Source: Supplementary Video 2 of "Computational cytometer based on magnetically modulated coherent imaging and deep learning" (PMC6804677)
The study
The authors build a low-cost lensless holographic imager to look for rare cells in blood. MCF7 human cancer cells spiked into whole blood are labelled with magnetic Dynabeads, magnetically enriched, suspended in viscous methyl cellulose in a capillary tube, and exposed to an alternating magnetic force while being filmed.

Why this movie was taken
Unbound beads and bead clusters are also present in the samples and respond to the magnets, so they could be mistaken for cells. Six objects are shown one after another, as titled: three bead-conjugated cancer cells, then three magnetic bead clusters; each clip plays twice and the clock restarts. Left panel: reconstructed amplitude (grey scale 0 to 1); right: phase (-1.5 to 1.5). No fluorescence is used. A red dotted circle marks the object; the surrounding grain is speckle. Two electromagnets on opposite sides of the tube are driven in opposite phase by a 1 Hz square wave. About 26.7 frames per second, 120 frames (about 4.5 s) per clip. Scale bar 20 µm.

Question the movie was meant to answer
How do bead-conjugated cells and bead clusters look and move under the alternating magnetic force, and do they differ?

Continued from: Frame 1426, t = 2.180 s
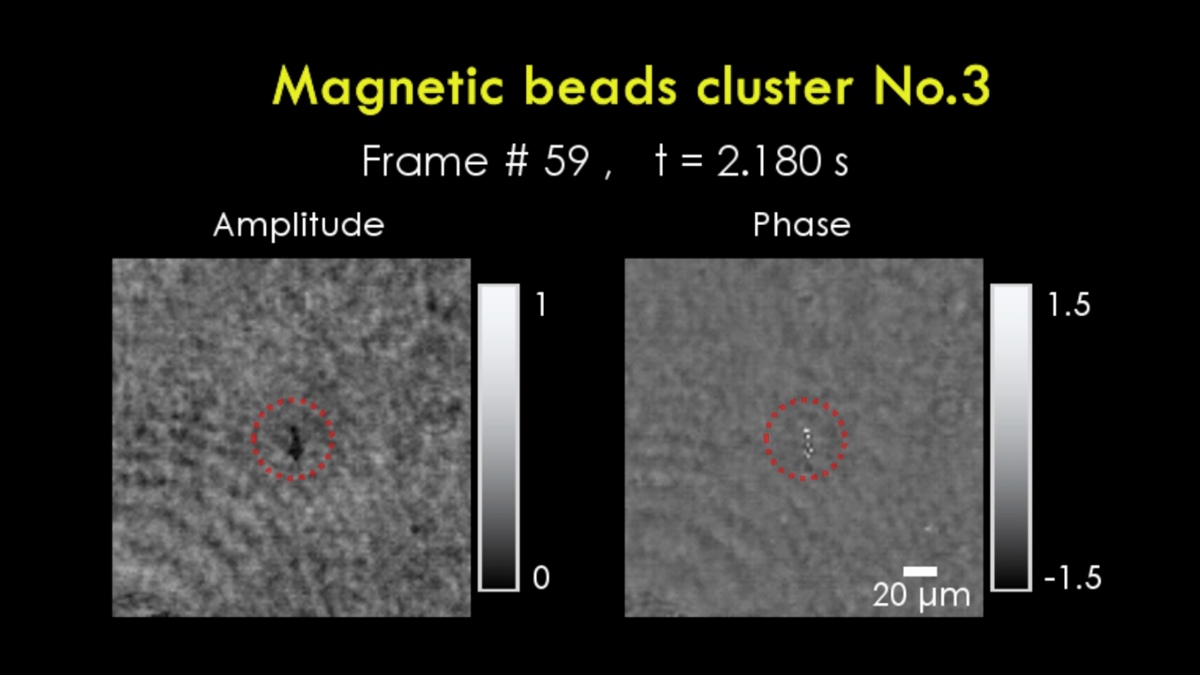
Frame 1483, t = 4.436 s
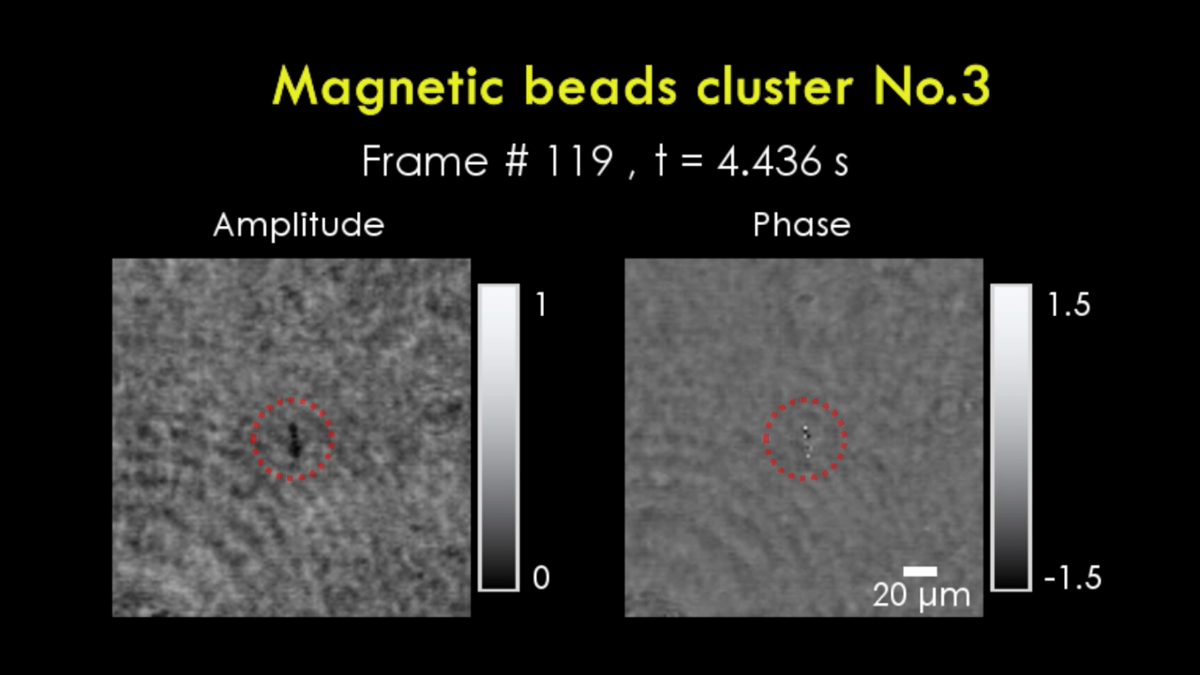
The joined bead chain keeps rocking with the magnets to the end of its run, without splitting. It leans one way at 2.18, 2.52, 3.38 and 4.44 s and the other way at 2.90 and 3.72 s, which fall in separate parts of the 1 Hz cycle, a total swing of about 14°. The lean persists slightly past each half second, the new one is mostly reached about 0.2 s later, and the chain is nearly upright at 4.10 s, so it swings with a short viscous lag as its induced moments follow the changed field. The phase specks nearly vanish at 4.10 s and return by 4.44 s, but they drop out at irregular moments elsewhere too, so phase wrapping or reconstruction is as likely as a tip out of plane.

The thick end slims between 3.72 and 4.10 s while the chain stays about 20-23 µm long, so side beads may be slipping into line, or the chain is rolling. All three bare clusters thus appear as thin lines that rock by 10-14°, whereas the cells turned as bulky, strongly absorbing bodies and then answered each magnet much more weakly in angle. Only the first cell travelled more than a few micrometres.

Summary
Superparamagnetic beads magnetise in the field, turning or pulling whatever carries them against viscous drag; the MCF7 cells appear to be passive loads. Each cell made one large, early, lasting change of pose: cell 1 turned about 50° in the image plane by about 2.2 s with its length unchanged, cell 2 went from separate patches to a dark triangle by about 0.8 s, and cell 3 turned about 40° by about 1.3 s. Torque on an uneven bead coat probably turned and partly rolled them, though bead packing or defocus could contribute. All three then kept responding at 1 Hz: cell 1 zigzagged by 1-2 µm and crept 5-6 µm in all, while cells 2 and 3 rocked or shifted by less than half a micrometre.

Bare beads formed thin chains, and all three rocked as the magnets alternated. Cluster 1 swung by about 10°. Cluster 2 aligned within about 0.25 s, then swung by about 13°, as neighbouring bead rods did. Cluster 3's two groups approached slowly, snapped together between 1.25 and 1.35 s, then swung by about 14°. Each swing was mostly complete about 0.2 s after a switch. Drag probably limits travel in each half-second stroke.

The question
The movie answers partly. Appearance differs clearly: the cells are bulky, strongly absorbing bodies, about 16-35 µm across in their held poses, with a broad or mottled phase signal (cell 1 at 4.44 s, cell 2 at 2.93 s, cell 3 at 3.01 s). The clusters are thin, 15-28 µm long, with isolated phase specks (cluster 1 at 0.04 s, cluster 2 at 4.21 s, cluster 3 at 4.44 s). Motion differs in degree, because both kinds follow the 1 Hz drive. The clusters swing by 10-14° each half cycle (cluster 2 at 2.67 versus 3.27 s; cluster 3 at 3.38 versus 3.72 s), whereas the cells reorient slowly once and then rock much less, or in cell 1 shuttle. The companion 40x movie also shows bead-carrying cells and bead rods rocking repeatedly, so rocking alone does not mark a cluster. Three objects per class and missed depth motion leave reliable separation unproven.

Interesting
1. The cells settle near one average pose, which could mean the bead coat is uneven, perhaps because its surface target is patchy or beads gather after binding. Confidence is high for turning and low for the cause. Fluorescent antibody against the target, imaged in 3D with the beads before and during magnetisation, would test this.

2. Cell 1 is about 34 µm long throughout, much larger than the others, and it alone travels, with forward strokes about twice its backward ones. It could be two cells, or one cell carrying a large bead load; unequal magnets or slow drift could bias its strokes. Confidence is high for the zigzag and low for the cause. Nuclear and membrane stains, and swapping the magnets, would help.

3. Cluster 3's groups merge for good with a late acceleration, suggesting that the field itself assembles beads and might also repack those on cells. Confidence is high for merging, fairly high for magnetic attraction and low for repacking on cells. Field-off controls, varied field strength and tracking of individual labelled beads on live and fixed cells would test this.

